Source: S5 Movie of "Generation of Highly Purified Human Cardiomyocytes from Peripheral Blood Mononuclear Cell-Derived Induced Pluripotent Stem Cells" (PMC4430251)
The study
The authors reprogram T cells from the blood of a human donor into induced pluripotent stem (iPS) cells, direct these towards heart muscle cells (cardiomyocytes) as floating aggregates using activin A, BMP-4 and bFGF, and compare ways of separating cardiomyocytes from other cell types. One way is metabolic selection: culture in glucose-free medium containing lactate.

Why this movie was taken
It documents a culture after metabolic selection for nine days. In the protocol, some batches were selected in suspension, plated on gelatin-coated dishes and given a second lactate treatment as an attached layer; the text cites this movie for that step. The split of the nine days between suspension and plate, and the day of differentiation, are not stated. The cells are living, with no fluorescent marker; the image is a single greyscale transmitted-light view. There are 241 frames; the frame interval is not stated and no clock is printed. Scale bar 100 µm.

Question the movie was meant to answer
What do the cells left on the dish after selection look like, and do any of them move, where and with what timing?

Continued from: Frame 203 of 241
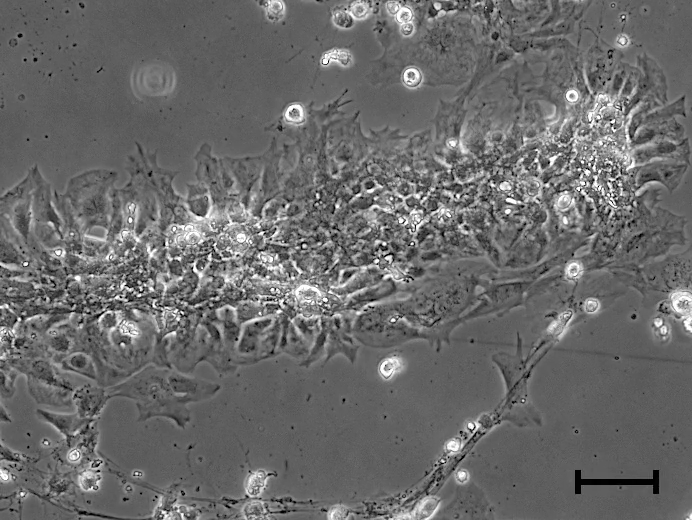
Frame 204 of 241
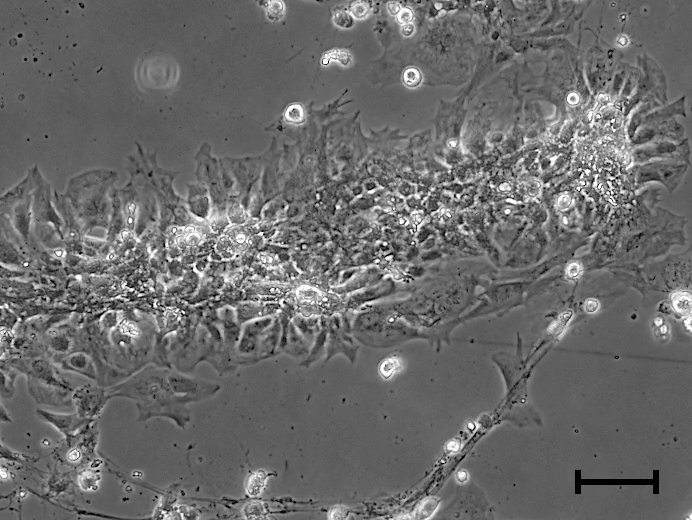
The band contracts in full, inside the window that its steady pace predicted. In this single frame step the rounded cell beside the dense knot is drawn to about 4 µm, and cells along the whole core shift, including those of the bright cluster several hundred micrometres away. The marginal anchorages hold, so the force is generated within the tissue rather than by whole-field drift. The lower strand now starts to move as well, by about half a micrometre, the first time the two tissues have begun almost together.

The band's onset follows the last by 43–44 frames, after 42, 43 and 42, which makes slow, regular spontaneous beating by cardiomyocytes the best reading. A pacemaker cell has reached threshold, and the action potential has probably released calcium throughout the connected core. The strand's onset comes about 56 frames after its own previous one, as its separate rhythm predicted. Near-coincidence here is therefore probably chance rather than transmission, because the strand ignored the band's onsets at frames 75, 118 and 160.

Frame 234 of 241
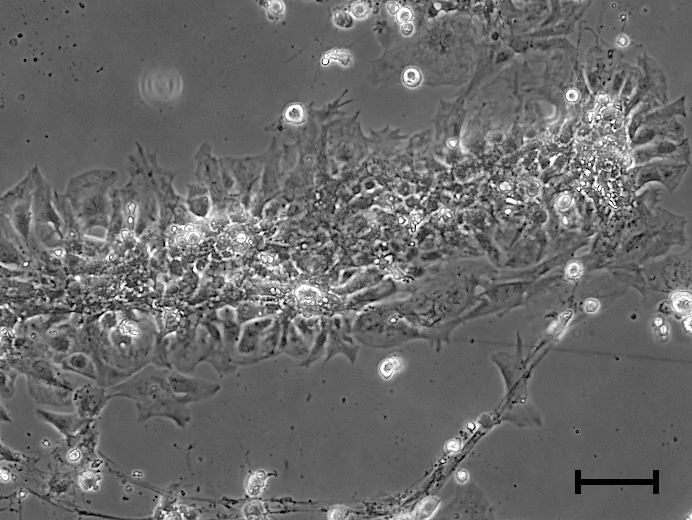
Both tissues complete a contraction and return to diastole. The band peaks near frame 206, with the rounded cell beside the dense knot drawn in about 5.7 µm; it is still held 5 µm in at frame 209, and nearly all of it is recovered by frame 212. The bright cluster is also still displaced at frame 209 and recoils slightly ahead of the knot. The lower strand and lower cord, starting about a frame after the band, reach 4 µm by frame 206 and relax by about frame 212. Nothing moves clearly again through frame 234, and the marginal anchorages hold.

If these are cardiomyocytes, falling calcium has released the cross-bridges and elastic recoil has restored resting length. Cells beside the knot stay contracted about one frame longer than the cluster in every band beat seen, so the cycle is stereotyped but not uniform along the tissue. Longer local activation or different mechanical loading could explain this. The next band onset would fall near frames 246–248 and the strand's near 257–261, both after the recording ends.

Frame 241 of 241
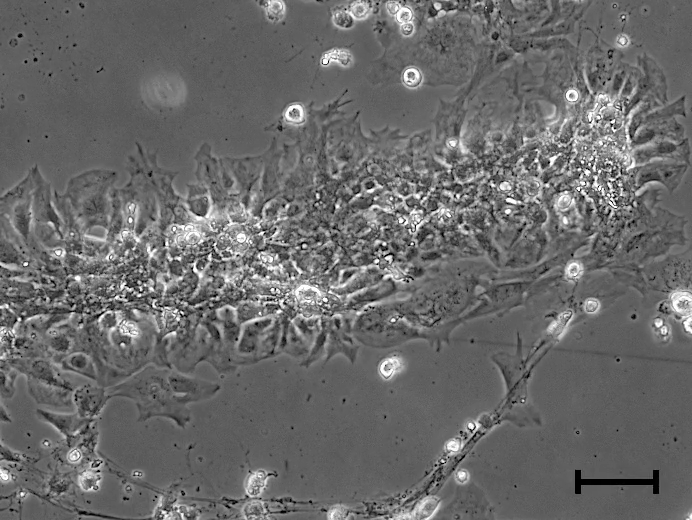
All the cells stay in diastole to the end of the recording. The rounded cell beside the dense knot and the bright cluster hold their relaxed positions and outlines, as do the spread margins, cord and lower strand. Only the out-of-focus object, probably floating debris, keeps shifting, so the recording has not stalled. No beat was expected before about frame 246, so this rest fits both slow paces but cannot test them.

Across the movie the band contracted five times, with onsets at frames 33, 75, 118, 160 and 204, and the lower strand with its part of the cord four times, at frames 38, 91, 148 and 204. Within the band, regions up to about 800 µm apart moved within about a frame of each other, which suggests gap-junction coupling. The band and the strand kept different intervals, about 43 and 56 frames, so they are separately paced. The pointed margins and the upper cord showed no clear contraction of their own. Beating strongly supports cardiomyocytes in both tissues, but cannot establish the identity of every survivor.

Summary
The dish holds probable T-cell-iPS-derived cardiomyocytes that survived nine days of lactate feeding, a fuel cardiomyocytes can oxidise while many other cells depend on glucose. They form a crowded band whose thin margins stay anchored, joined by a slender cord to a sparser strand. The band contracted five times, with onsets at frames 33, 75, 118, 160 and 204, at intervals of 42–44 frames. Each beat moved core cells 1–6 µm, peaked within two to four frames and was nearly over eight to nine frames after onset. The lower strand and lower cord contracted four times, at frames 38, 91, 148 and 204, at intervals of 53–57 frames. In cardiomyocytes generally, pacemaker depolarisation triggers an action potential, calcium release and cross-bridge cycling, then calcium removal and elastic recoil; the movie shows only the mechanical part. The resting shape is almost the same in frames 1 and 241, so the cells cycled without lasting retraction or migration.

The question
The movie answers most of it. The survivors are a dense core of small cells, thinly spread marginal cells, a cord and strand, and rounded cells, some probably dying. The whole core moves, along about 800 µm, with regions starting within about a frame of one another; small groups beyond it move in time with it. The strand and lower cord move on a separate schedule, starting 5, 16, 30 and 1 frames after the latest band onset, so they do not follow the band. Frames 32–41 show the two tissues beating in turn, frames 90–94 and 147–151 the strand alone, and frames 117–127 a whole band beat. Pointed marginal tips, the star-shaped cell and the upper cord are at most passively tugged. The rate in seconds is unknown. Beating supports cardiomyocytes in band and strand, not purity of the whole culture.

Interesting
First, two contracting tissues joined by a cord beat independently. The upper cord may consist of non-cardiac cells, or have too few gap junctions to bring the muscle beyond it to threshold. In two movies of plated cells from the same study before the second selection, separate beating patches in a continuous cell layer kept one shared rhythm, so losing bridging cells during selection may have uncoupled this strand; those are different fields, so this is a guess. In other cultures, fibroblasts can link cardiomyocytes electrically, but with slowed conduction and occasional loss of synchrony [PMC3123623]. Confidence in independence is high, in the cause low. Voltage mapping with connexin 43, troponin T and vimentin staining of the cord would test it.

Second, cells beside the knot stayed contracted about one frame longer than those of the bright cluster in all five band beats (about 6.7 against 5.7 frames at half height). Local activation may last longer there, or the load may differ. Confidence in the difference is moderate to high, in its cause low. Fast calcium imaging with traction-force measurement would separate these.

Third, contraction filled only about a sixth of each band cycle, against about a quarter to a third in the two earlier plated cultures. Slower pacing after selection, perhaps through changed metabolism or fewer pacemaker cells, would do this. Confidence is low, because frame intervals, fields and culture ages may differ. Timed recordings of one field before and after lactate would tell.

